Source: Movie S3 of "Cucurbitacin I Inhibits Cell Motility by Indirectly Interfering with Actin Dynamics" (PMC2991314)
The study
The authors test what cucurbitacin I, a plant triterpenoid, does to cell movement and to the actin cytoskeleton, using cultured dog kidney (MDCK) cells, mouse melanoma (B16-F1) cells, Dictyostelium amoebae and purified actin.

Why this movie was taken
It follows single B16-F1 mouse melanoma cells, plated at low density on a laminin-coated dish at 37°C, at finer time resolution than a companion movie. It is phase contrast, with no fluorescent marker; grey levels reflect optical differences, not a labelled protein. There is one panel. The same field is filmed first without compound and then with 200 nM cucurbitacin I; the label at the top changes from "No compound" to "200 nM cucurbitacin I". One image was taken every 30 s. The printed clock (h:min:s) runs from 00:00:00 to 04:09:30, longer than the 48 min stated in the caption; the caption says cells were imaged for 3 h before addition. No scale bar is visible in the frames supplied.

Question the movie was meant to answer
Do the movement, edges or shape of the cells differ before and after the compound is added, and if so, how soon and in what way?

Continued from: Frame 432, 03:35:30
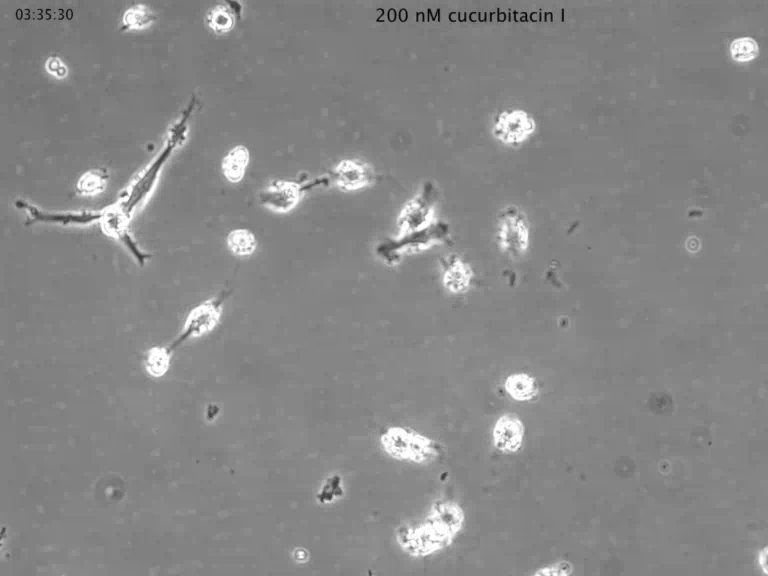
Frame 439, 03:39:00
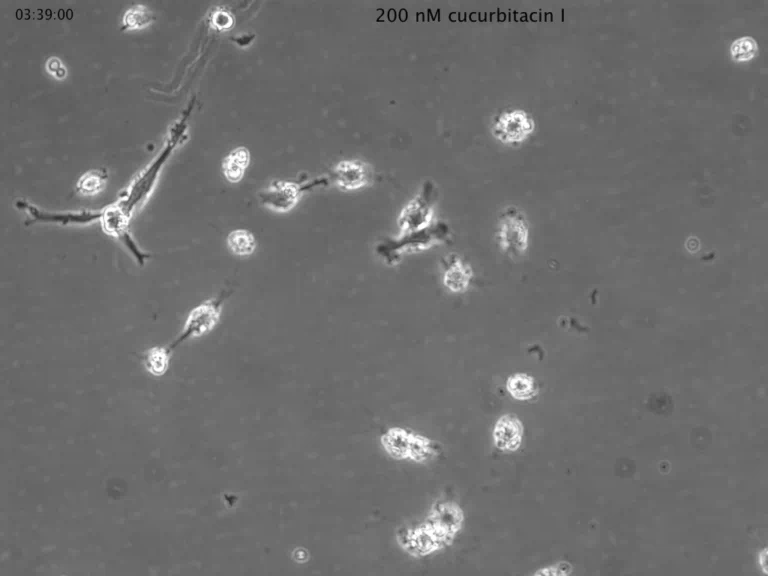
The attached cells remain arrested over these 3.5 minutes, with no fan or new process. The elongated pair keeps its link, the Y-shaped cell its shrunken edge, and the long processes their length.

Long wavy strands now run from the field's upper edge past the uppermost blebbed cell toward the tip of the tallest process, but the cells almost certainly did not grow them. They appear within 30 seconds and span several cell widths, far faster than actin-driven extension, and neither the cell nor the process changes shape. Drifting fibrous material is most likely; retraction fibres would need a withdrawing edge, and none is seen.

The dark fragment on that blebbed cell slides off over about 2 minutes without reshaping it, so it was only loosely caught. The oval cell looks two-lobed again as the field dims, further supporting a lighting effect. Stalled actin turnover still fits, with viability unresolved.

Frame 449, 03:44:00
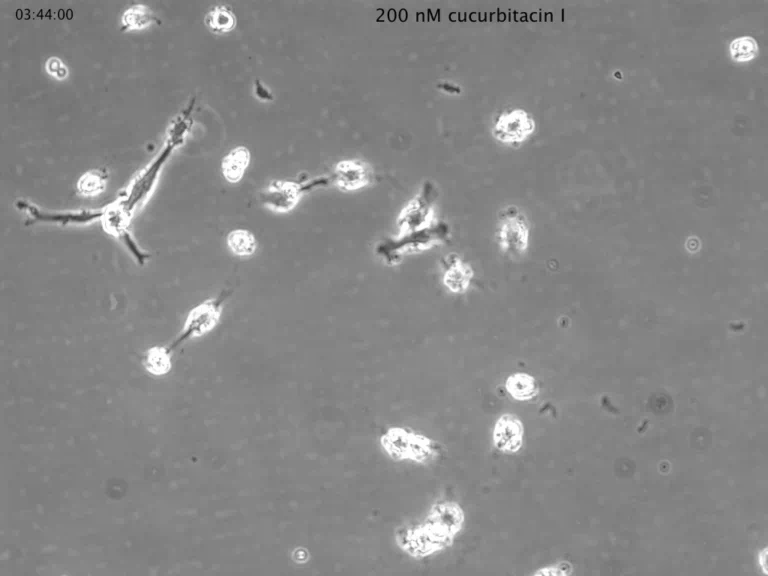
The attached cells remain arrested over these 5 minutes, with no fan or new process that can be credited to them. The elongated pair keeps its thin link and upper strand, the Y-shaped cell its shrunken edge, and the long processes their length.

The wavy strands were drifting material, as suspected. A strand of the same kind lies in open space in mid-field by 03:40:00, reaches the lowest cells 30 seconds later and is gone by 03:41:30, leaving each cell it passes with the same outline. Retraction fibres, fixed to laminin, could not travel like this.

A faint arc beside the tip of the tallest process at the end resembles a thin fan, but it is absent a minute earlier and the tip is unchanged. It is probably out-of-focus debris; a true lamellipodium should persist and ruffle there.

Anchorage thus still outlasts protrusion. This fits stalled actin turnover, but dead or dying cells could look equally still.

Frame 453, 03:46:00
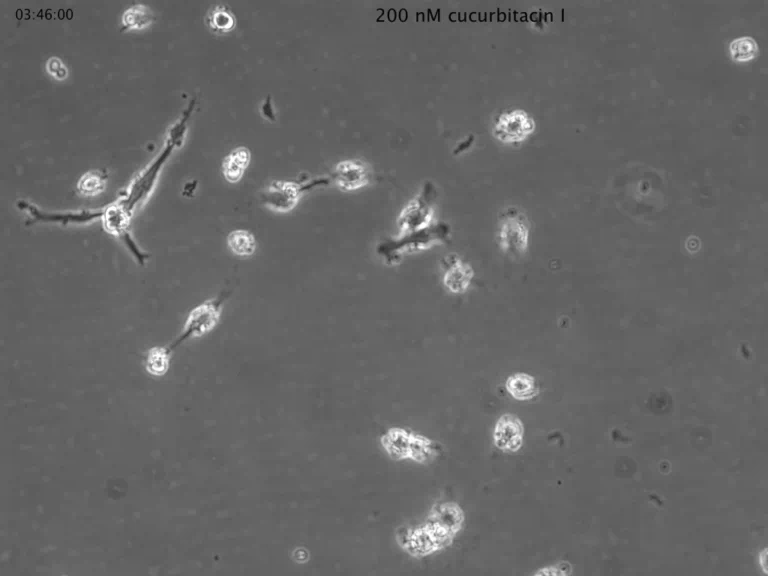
The attached cells remain arrested over these 2 minutes, with no fan or new process. The elongated pair keeps its thin link and upper strand, the Y-shaped cell its shrunken edge, and the long processes their length.

The faint arc beside the tip of the tallest process was not a lamellipodium: it is gone within 30 seconds, while the tip keeps its outline. A dark clump then shows against the process just below the tip, comes free by 03:45:30 and drifts on, so the arc was probably that clump's out-of-focus halo as it passed above. A similar faint ring around a blurred body in open space at the end, with no cell beneath it, supports this.

The oval cell looks more lobed again as the field dims, which fits lighting rather than shape change. Anchorage still outlasts protrusion, and so short an interval cannot separate stalled actin turnover from lost viability.

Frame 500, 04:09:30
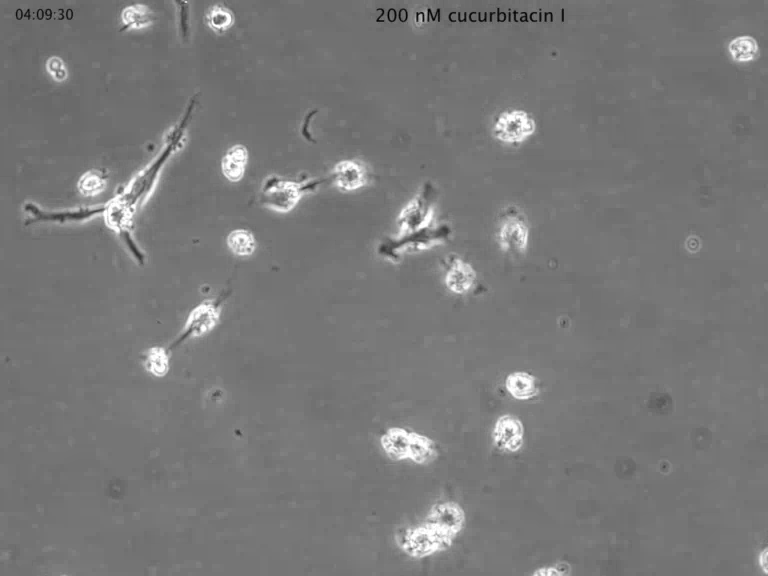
The cells remain unable to protrude at the end of the movie, four hours by the printed clock after cucurbitacin I, but slow contraction still touches a few of them. The beaded tip of the tallest process draws further in and leaves a thin strand beyond it. The left process keeps nearly its full length. Tension against weakening adhesion would do this, as would slow deterioration. The clump that had slid down the tallest process is no longer distinct.

The left cell of the upper linked pair gains a dark cap by 03:54 that persists. It is not a revived lamellipodium: a free clump drifts down onto that cell between about 03:50 and 03:53 and sticks, while the cell beneath keeps its outline.

Overall, active edge turnover gave way within minutes to blebbing, near-arrest and uneven retraction without replacement. Stalled actin turnover fits that early speed best; the late stillness alone cannot exclude dying cells, because neither washout nor viability was tested here.

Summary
B16-F1 cells crawl by assembling and dismantling actin at thin lamellipodia, while myosin pulls the body and rear forward over laminin adhesions. Untreated, they lost, moved and enlarged fans within 8 minutes (00:00–00:08). Cucurbitacin I was added at about 00:08:30–00:09, when one image is blank and the label changes. The first cell rounded and the first blebs appeared by 00:11–00:12; blebs dotted several cells by 00:14 and most by 00:20.

Near-arrest followed: many blebs stayed in place, a few fans lingered, and lost fans were not replaced. Cells then drew in slowly and unevenly. By 01:39 most were compact, and the Y-shaped cell's long-lived fan had shrunk. From about 02:25 to 02:46 the elongated pair rounded, leaving a thin link. Long processes persisted, though the tallest drew in gradually, and cells stayed anchored to 04:09:30, so loss of attachment alone cannot explain the arrest.

Stalled actin turnover with continuing tension probably explains the early sequence. Later, declining viability could contribute. Actin, myosin and adhesions were not labelled.

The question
Yes: movement, edges and shape all differ, and the first changes come about 2–3 minutes after the label changes. Before it, fans form and shift (00:00–00:08); afterwards edges bleb, change at the cells falls below half by about 00:22, and cells slowly retract and round (01:39, 02:46:30). No fan returns by 04:09:30.

The movie answers whether, how soon and in what way cells change, but only partly why. The untreated stretch is short, there is no vehicle control or washout, and a disturbance from adding fluid is not excluded. In the companion movie at 100 nM, cells spread and moved again after washout, so a shorter, weaker exposure is reversible. In another, the filament stabiliser jasplakinolide caused a similar halt and retraction with a few arms kept, which fits over-stable filaments without proving them. The printed clock disagrees with the caption, so absolute times are provisional.

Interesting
1. Many blebs persisted: the crown on the granular rounded cell is recognisable from 00:20 to about 02:46, whereas ordinary blebs retract in 1 to 2 minutes [PMC4632591]. Cortex rebuilding or contraction inside them may fail. The persistence is fairly certain, the cause is not. Image LifeAct and myosin light chain in single blebs, with and without blebbistatin.

2. Cells responded unevenly: the crossing-process cell kept long arms for four hours while neighbours rounded, and its body crept about three-quarters of its width toward the tallest process without any fan. Arms held by stronger adhesions or braced by microtubules might haul it. The difference is clear; the explanation is a guess. Label tubulin and paxillin, then cut an arm with a laser to test its tension.

3. Retraction ran slowly long after protrusion stopped: the elongated pair's upper tip crept in at a nearly steady pace for over two hours. Myosin tension may pull until adhesions fail, though dying cells could look similar. Confidence is good for the slow pace and low for the cause. Combine traction-force imaging with a viability dye, ROCK inhibition and washout.

